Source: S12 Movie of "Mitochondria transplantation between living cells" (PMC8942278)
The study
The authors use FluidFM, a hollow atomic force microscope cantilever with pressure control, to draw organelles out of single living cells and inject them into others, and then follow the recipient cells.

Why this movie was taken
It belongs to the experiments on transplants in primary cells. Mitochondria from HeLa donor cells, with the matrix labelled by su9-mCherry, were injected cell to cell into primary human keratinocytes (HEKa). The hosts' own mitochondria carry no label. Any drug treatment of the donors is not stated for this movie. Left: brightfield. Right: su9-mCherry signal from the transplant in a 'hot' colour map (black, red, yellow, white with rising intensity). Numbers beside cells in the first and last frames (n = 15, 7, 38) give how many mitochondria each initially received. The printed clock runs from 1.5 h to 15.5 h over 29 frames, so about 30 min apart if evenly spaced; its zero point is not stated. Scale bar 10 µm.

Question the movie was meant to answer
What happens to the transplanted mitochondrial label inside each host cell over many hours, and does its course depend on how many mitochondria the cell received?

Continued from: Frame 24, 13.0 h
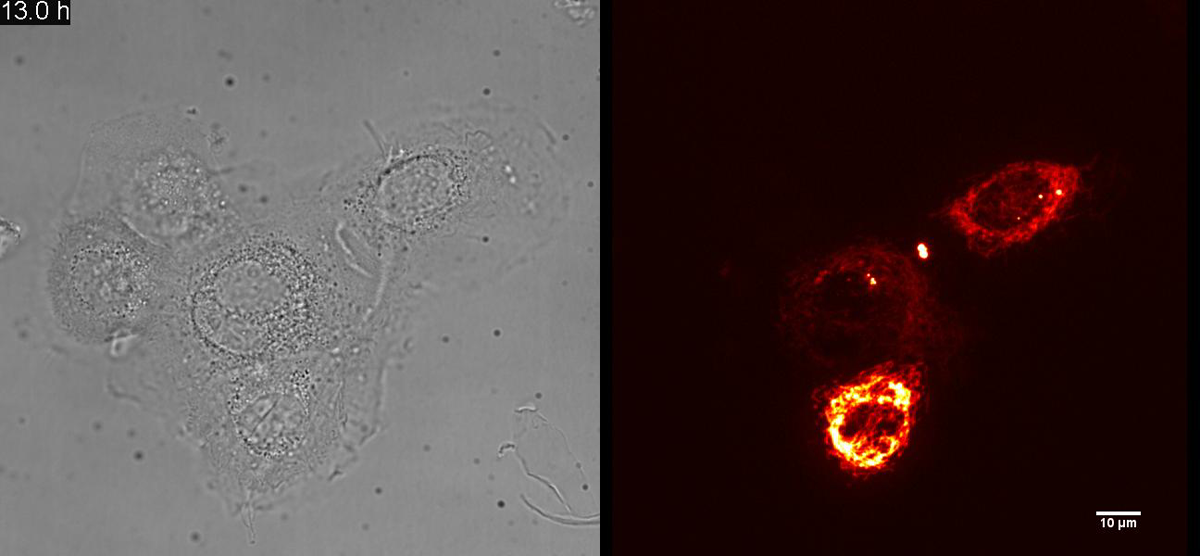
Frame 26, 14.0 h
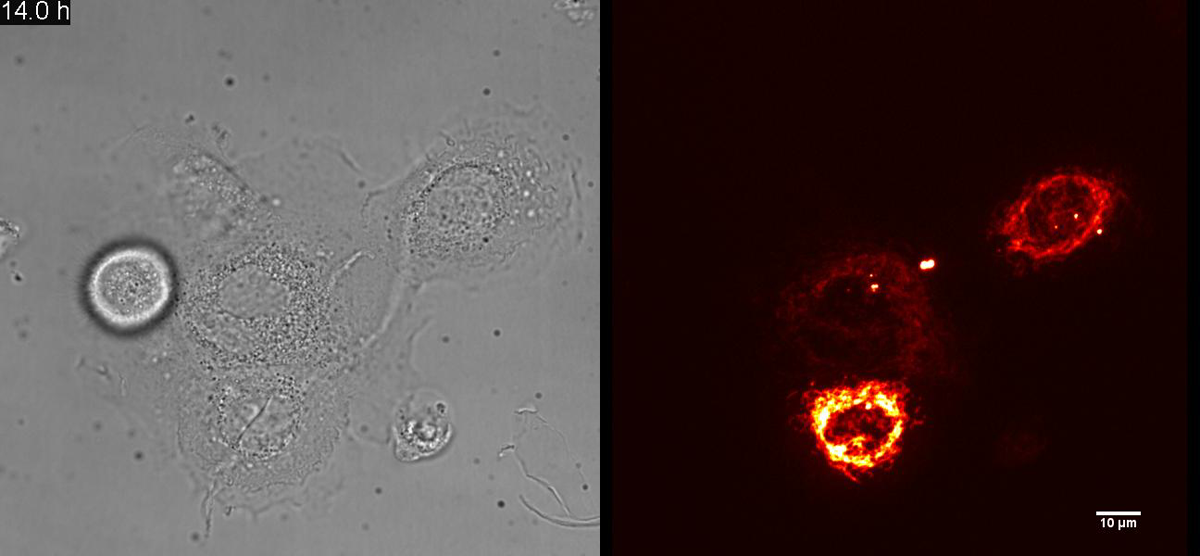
An unlabelled neighbour of the n = 7 cell has probably entered mitosis. It lies flat at 13.0 h, is round by 13.5 h and has a strong refractive halo by 14.0 h, as expected when a cell releases adhesions and its cortical tension and internal pressure rise. Its smooth outline and lack of blebs argue against apoptosis, but no chromosomes are visible, so detachment remains possible. The small round body that appears beside the group at 14.0 h is probably a drifting dead cell; its faint haze could be autofluorescence.

The n = 15 cell carries its network another 10 µm or so away, slowing slightly as the ellipse widens, and keeps three puncta. The doublet turns but moves only about 3 µm, which argues further against towing.

The n = 38 ring broadens toward the n = 7 border. Strands across its void become fainter, but a weak one still runs just beside the persistent nuclear line, so a tubule in the nuclear cleft remains the best explanation. The n = 7 mesh stays faint with its puncta, so the dose difference holds.

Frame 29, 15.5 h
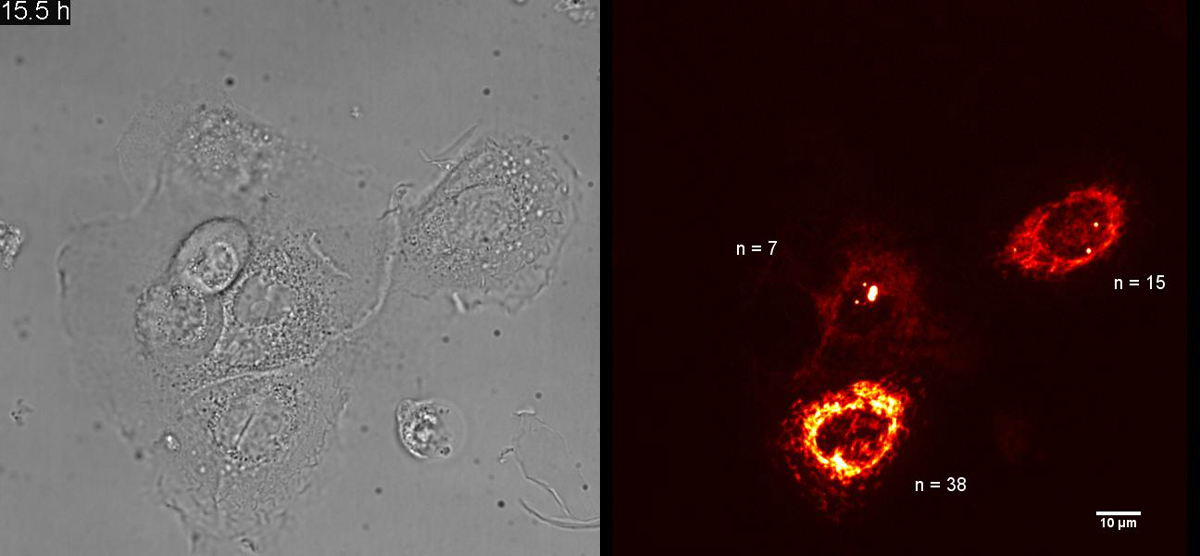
The unlabelled neighbour has divided, confirming mitosis over detachment: one round cell at 14.0 h becomes two adjoining daughters by 14.5 h. One then flattens while the other stays rounder, as daughters rebuild adhesions at different speeds. Neither shows clear su9-mCherry, as expected for a cell that received no transplant. The n = 7 network narrows beside them, probably as they press on it.

The doublet moves only 3 to 4 µm per half hour until 15.0 h, then about 9 µm to a place over one n = 7 nucleus, near this cell's small puncta, while the nuclei barely shift. This second inward run makes the n = 7 cell its likelier host and revives dynein transport. Because it lies over the nuclear outline, it must be above, below or in a fold of that nucleus, so a position on the cell surface remains possible. It is still undiluted, so probably fusion-incompetent or lysosomal if it is inside.

The n = 15 cell nearly stops migrating. The n = 38 cell keeps evening out its label: its saturated area falls by about a third while the network widens and its displayed total stays nearly constant. Network label survives at every dose, faintest in n = 7 and strongest in n = 38. Load therefore mainly sets label concentration, not whether it spreads or persists, though one cell per dose cannot settle this.

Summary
A keratinocyte's mitochondria form a dynamic network that fuses, divides and moves. A fused donor organelle should therefore share its su9-mCherry matrix with unlabelled host tubules. At 1.5 h the donor organelles were compact, saturated bodies, and until about 3.0 h they mainly shuffled and clumped. A faint cytosolic haze in the n = 15 and n = 38 hosts, probably label leaked or carried over during transfer, was present from the start and was no longer distinct by about 6 h. Dim threads appeared beside the donor bodies at 3.5 h, and by 4.5 to 5.0 h all three hosts had a labelled mesh, as fusion predicts. The n = 7 cell lost most of its concentrated clump by 5.0 h and the n = 15 cell by about 6.5 h. By 9.0 h the n = 15 network outlined its nucleus, while the n = 7 network was still uneven. The n = 38 ring kept saturated patches to the end, although they shrank after about 11 h. The networks then changed shape with their cells: the n = 15 cell migrated away until about 15 h, and an unlabelled neighbour divided between 14.0 and 14.5 h. All three hosts were still attached, with labelled networks, at 15.5 h.

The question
The movie answers this partly. The fate of the label is fairly clear: discrete bodies (1.5 h) give way to threads (3.5 h), a mesh (5.0 h) and perinuclear networks (9.0 to 15.5 h), while a few puncta stay undiluted. Spreading began at about the same time at every dose, so seven mitochondria were enough. Concentrated material lasted longer at higher dose, and final network brightness followed dose, faintest at n = 7 and strongest at n = 38. Once spread, the label was largely kept. The n = 15 network, almost unsaturated after 8.0 h, stayed within about 20% of its 8.0 h displayed signal and ended near it. The n = 7 network dimmed mainly by spreading over about 30% more area between 8.5 and 15.5 h at a nearly constant sum. However, there is one cell per dose, saturation hides early amounts and the n = 38 total, and host size differs. Without a host mitochondrial marker, fusion is inferred; it is supported by this study's U2OS movie, where a donor body opens into a labelled host network in about an hour.

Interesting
First, one doublet first seen at 5.0 h stayed saturated and of similar size while it travelled over and between the n = 15 and n = 7 cells, ending over an n = 7 nucleus. It may be a fusion-incompetent mitochondrion or lysosomal cargo, or it may lie on the cell surface. I am confident that it did not dilute, but unsure of its host or nature. LAMP1, TMRM and membrane markers with z-stacks would test this.

Second, the n = 7 host appears binucleate, and its label stayed graded for hours. A larger host network may add to the dilution attributed to low dose, and patchy connectivity may slow mixing. The n = 38 host also has a divided nuclear outline, either two pressed nuclei or one cleft nucleus, with a labelled strand beside the dividing line. I am fairly sure of the two nuclei in n = 7 but unsure of the effect. Matching doses by host mitochondrial volume, and photoactivating matrix GFP, would test it.

Third, the early haze means that not all injected label arrived inside intact mitochondria. Host mitochondria can import injected precursor protein (PMC8292824), so some network label might have come that way, although threads starting beside donor bodies favour fusion. Confidence in the haze is high, in its source low. Injecting donor cytosol without mitochondria would test it. The unlabelled neighbours, including the daughters, gained no clear network label, so transfer between these cells may be rare.

